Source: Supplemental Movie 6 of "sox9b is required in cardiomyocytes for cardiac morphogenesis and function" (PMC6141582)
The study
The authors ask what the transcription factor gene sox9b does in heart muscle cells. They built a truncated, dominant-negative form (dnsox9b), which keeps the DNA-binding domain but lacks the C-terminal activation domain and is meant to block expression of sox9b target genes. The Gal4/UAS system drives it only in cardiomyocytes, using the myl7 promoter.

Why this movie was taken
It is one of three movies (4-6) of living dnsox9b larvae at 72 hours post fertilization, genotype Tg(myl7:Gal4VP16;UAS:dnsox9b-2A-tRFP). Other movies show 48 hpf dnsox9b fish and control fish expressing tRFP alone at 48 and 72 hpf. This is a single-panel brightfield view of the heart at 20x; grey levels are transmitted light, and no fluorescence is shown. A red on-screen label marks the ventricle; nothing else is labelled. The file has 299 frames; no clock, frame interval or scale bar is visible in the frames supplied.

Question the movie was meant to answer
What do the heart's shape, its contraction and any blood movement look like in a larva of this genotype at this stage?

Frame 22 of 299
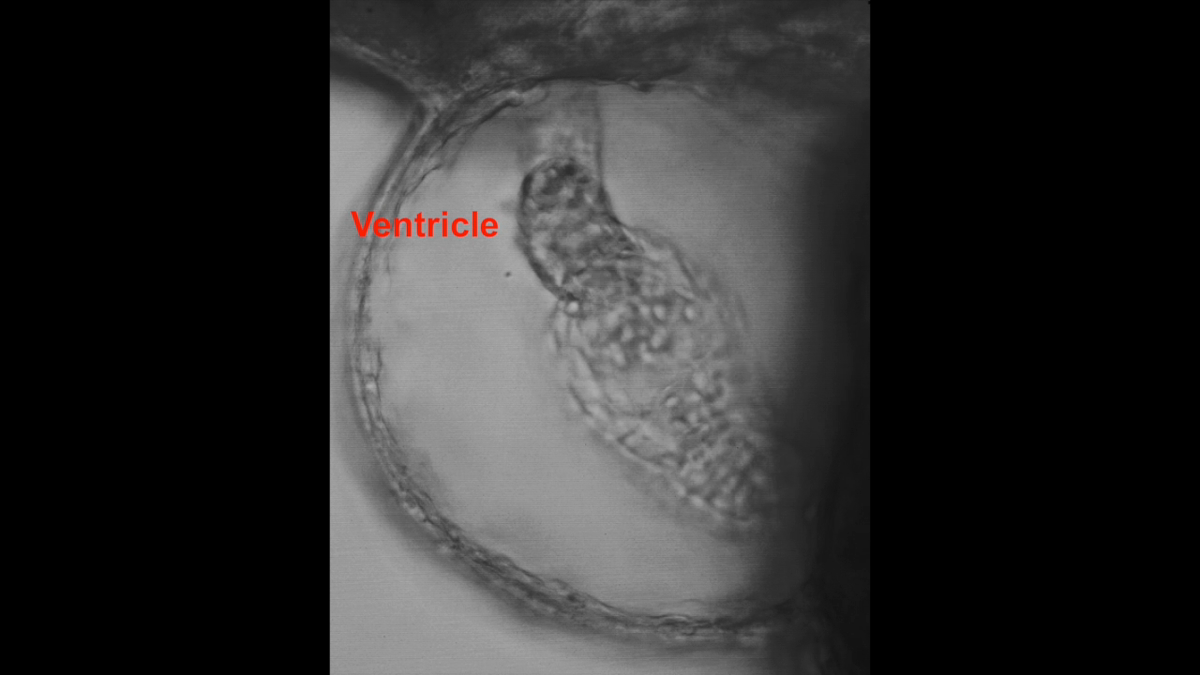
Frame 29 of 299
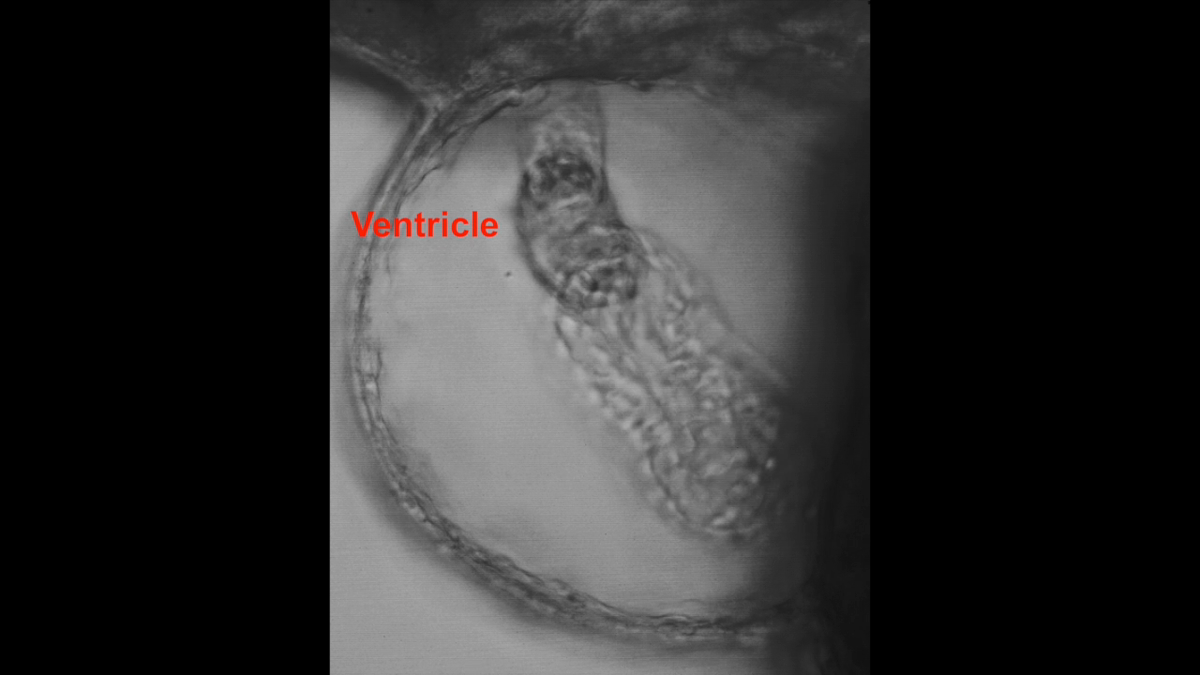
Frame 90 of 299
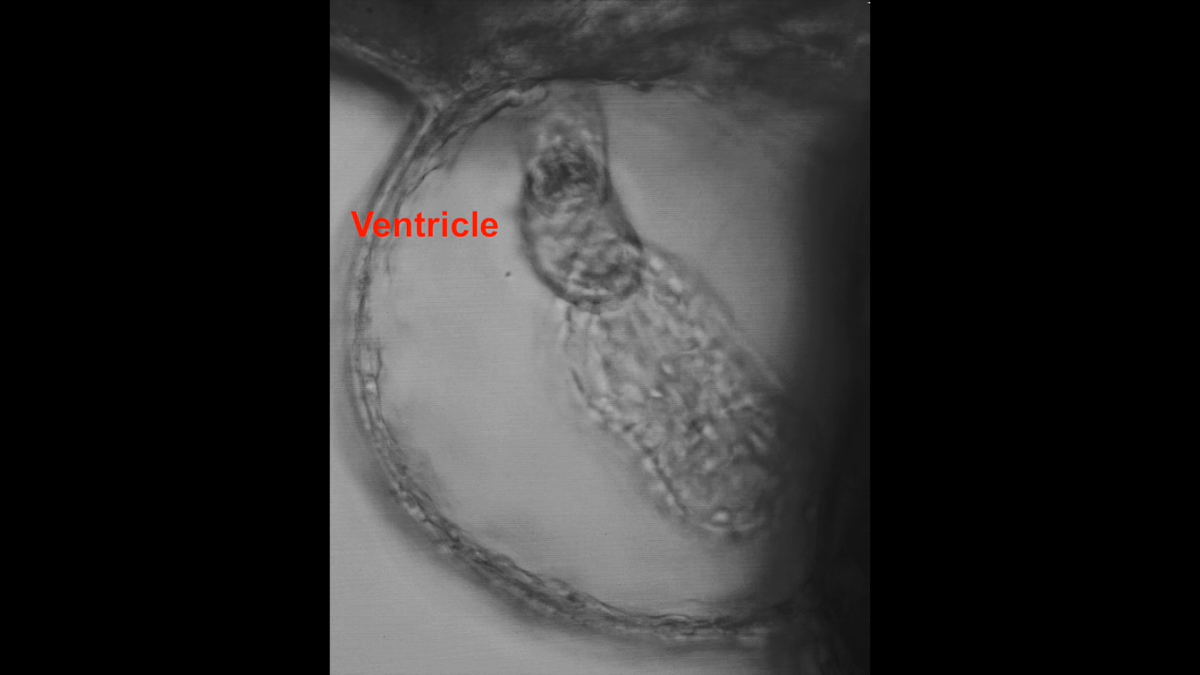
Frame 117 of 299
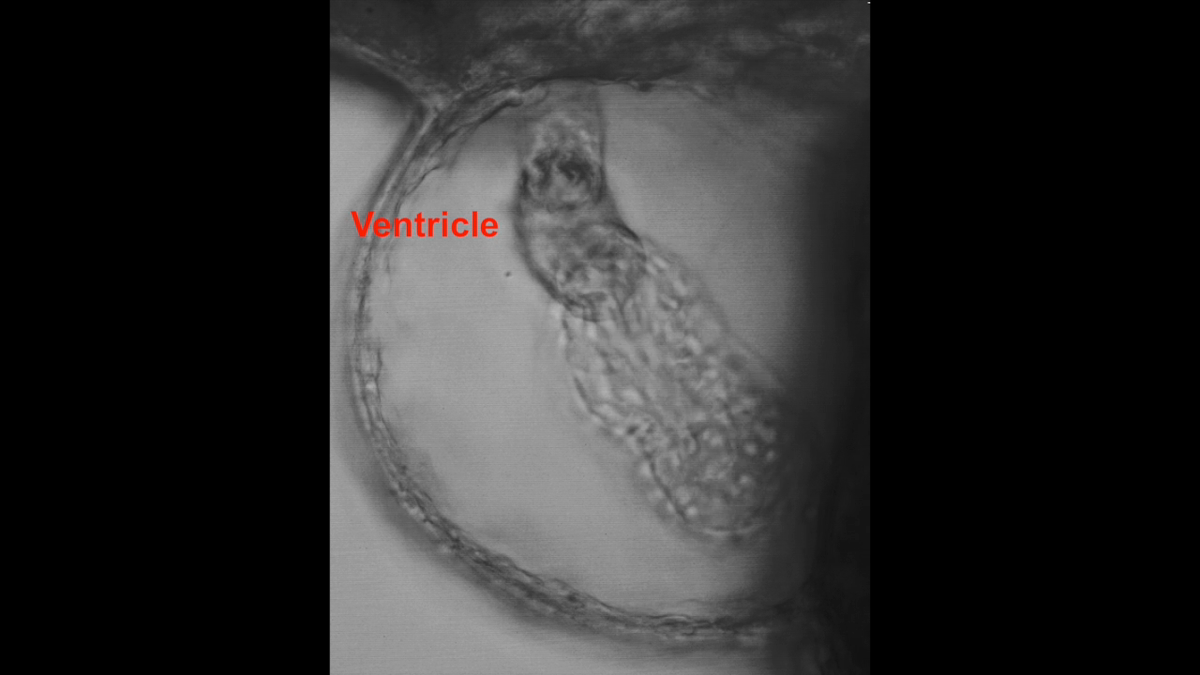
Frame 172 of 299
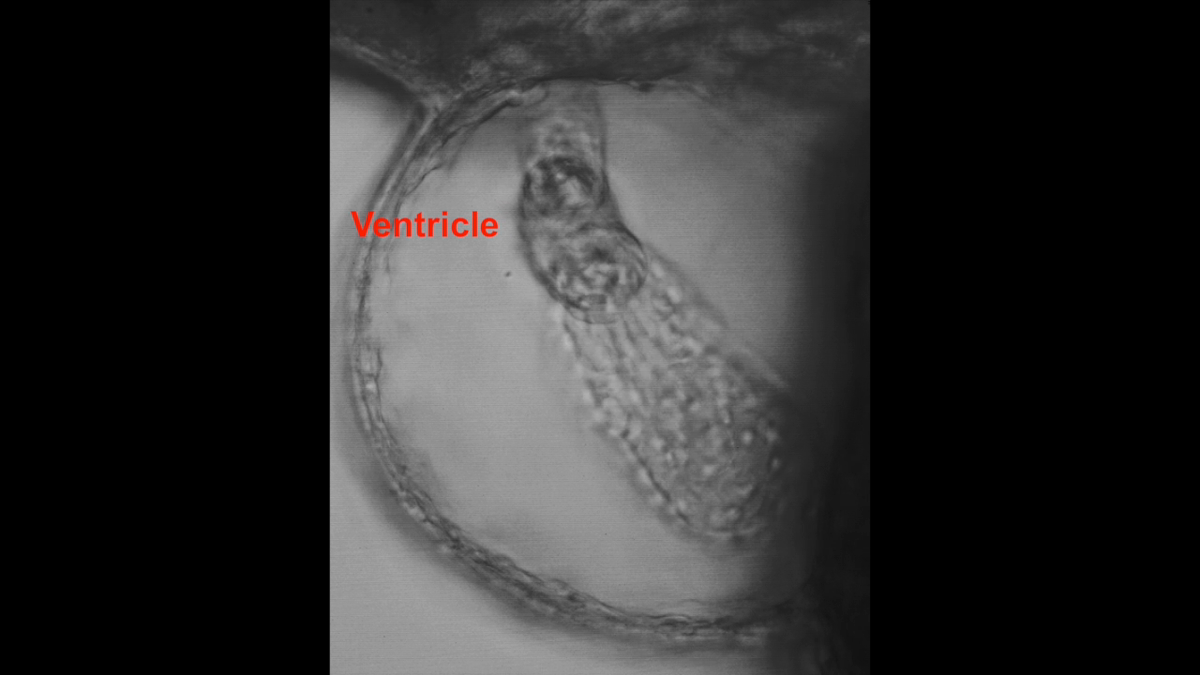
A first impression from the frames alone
The outflow cap may be blood drawn back from the outflow, not blood arriving from the atrium. Seen: when the ventricle releases, a dark cap forms at its outflow end in the same few frames as a separate packet of blood cells enters the inlet. A paler middle lies between them (frames 26, 29, 111, 224, 256, 281). The cap's darkness and the pale gaps inside it change from beat to beat, so it is partly contents and not only wall. Inference: cells from the new inlet packet would have to cross the whole chamber almost at once and leave its middle pale. Cells that were never ejected, or cells sucked back from the outflow as the ventricle reopens, would explain two separate dark ends more simply. If so, the ventricle is partly sloshing blood, and the earlier reading of the cap as forward-delivered cells needs revision.

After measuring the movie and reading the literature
Dark outflow cap: suck-back of blood not supported
In one mutant fish heart a dark patch forms at the exit end of the ventricle in all 10 beats, but the exit tube darkens only after the patch in 10 of 10 beats, so blood being sucked back is unlikely, while where the patch's blood does come from stays unproven.

The picture the reader described is there. In 10 of 10 beats of this single larva the relaxing ventricle shows a dark outflow end, with a dark inlet and, on average, a paler middle.

The cap is a mixture. At end-systole the outflow end already carries dark blobs arranged almost identically in every beat (correlation 0.91-0.95), which I read as wall. They cover about 30% of the peak dark area. The remainder varies twofold between beats and is probably blood.

Is that blood drawn back from the outflow? Visible cells should then be in the tube first and travel toward the ventricle. The cap reaches half-darkness before the outflow does in 10 of 10 beats, by a median 2.3 frames. Image motion in the outflow is away from the ventricle in 10 of 10. While the cap darkens by 0.058-0.180, outflow density changes by no more than 0.011. A small artificial dark clump moved slowly down the tube would have been detected in 10 of 10 beats; a very fast one might not. By eye, frames 222-226, 52-56 and 252-254 show the cap filling under a dome and the tube becoming textured afterwards. Return of visible cells is therefore unlikely. Cell-free backflow would be invisible, and how the outflow itself later fills is unresolved: near precedes far in only 4 of 10 beats.

Where the blood does come from is inferred and less secure. Forward filling is favoured because the inlet darkens before the cap in 8 of 10 beats (p 0.11) and because the repeating picture is lost from inlet toward outflow, although only one step of that order excludes zero. Several measurements speak against it. Near-atrial paling precedes the cap in 2 of 10 beats. With narrower segments the inlet leads in only 1 of 10, ties in 4 and follows in 5, and the cap begins before half of atrial emptying in 10 of 10. Wall movement and cells never ejected may therefore supply part of the cap. Low ejection in this genotype (about 20%, Fig 3) makes retention plausible, yet cap darkness does not follow end-systolic darkness.

The other five movies do not test the idea well. The paper reports weak ejection and, from Movies 3-5, a blocked outflow; the cap is not described. Outflow backflow has already been measured in medaka (PMC11346936). Labelled-cell tracking at high speed remains the deciding test.

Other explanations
A. Suck-back from the outflow (about 7%). For: two dark ends; middle and inlet move toward the atrium (+2.0, +1.8 px/frame) at lag -1; the near outflow darkens before the far outflow in only 4 of 10 beats, so the direction of the outflow's own later filling is unresolved; the cap-to-outflow CI by pattern loss touches zero (-0.2 to 2.2). Against: the 10 of 10 results above. Cell-free plasma backflow would be invisible.
B. Cells never ejected (about 20% as main source). For: about 30% of peak dark area is already there at end-systole; the cap starts before most atrial emptying (10 of 10); paper's ejection fraction about 20% (Fig 3d). Against: the end-systolic pattern is nearly identical in every beat (0.91-0.95), like tissue; cap peak does not follow end-systolic darkness (rho -0.27, p 0.45). Out-of-focus cells could be missed.
C. Wall alone: movement, thickness or focus (about 15%). For: early darkening (lags -6 to -3) keeps a repeating pattern, and the ventricle tip moves toward the outflow. Against: later darkening varies twofold and loses the pattern.
D. Codec or splice artefact (<1%).
A to C can each contribute a share.

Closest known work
Nearest for the proposed backflow: PMC11346936 (opened, passages): medaka velocimetry shows outflow-to-ventricle retrograde flow (0.3 mm/s at 13 dpf). Same: outflow backflow. Different: species, stage, no mutant, measured directly.
PMC2773122 (opened, passages): reversing flow is normal in early zebrafish hearts, strongest at the atrioventricular canal on days 2-3. Different valve site.
PMC3790852 (opened, passages): normal zebrafish ventricle; valve closing separates red cells into two groups and filling is largely out of plane, a possible ordinary reason for a pale middle. No mutant.
PMC6141582 (source, opened, passages): same movie; weak ejection, no cap.
PMC7969590 (search result only): prkd2 outflow stenosis.
Left as new: only the description of the cap's timing in this one larva; no new principle.

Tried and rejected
Half-darkening by narrow segment: unusable in the middle, which pales, and it does not give an inlet-first order. A one-frame dark blip in the middle at frames 53, 223, 281 was not consistent over beats. Near-to-far order within the outflow: 4 of 10, uninformative. Optical flow as blood speed: rejected because wall motion and blur are mixed in. Atrial darkness or loss as predictor of cap darkness: not significant. In control 72 hpf the pattern-loss test does detect varying contents (top 0.99 to 0.49), but every region begins to change at almost the same frames, so it does not validate the order test.

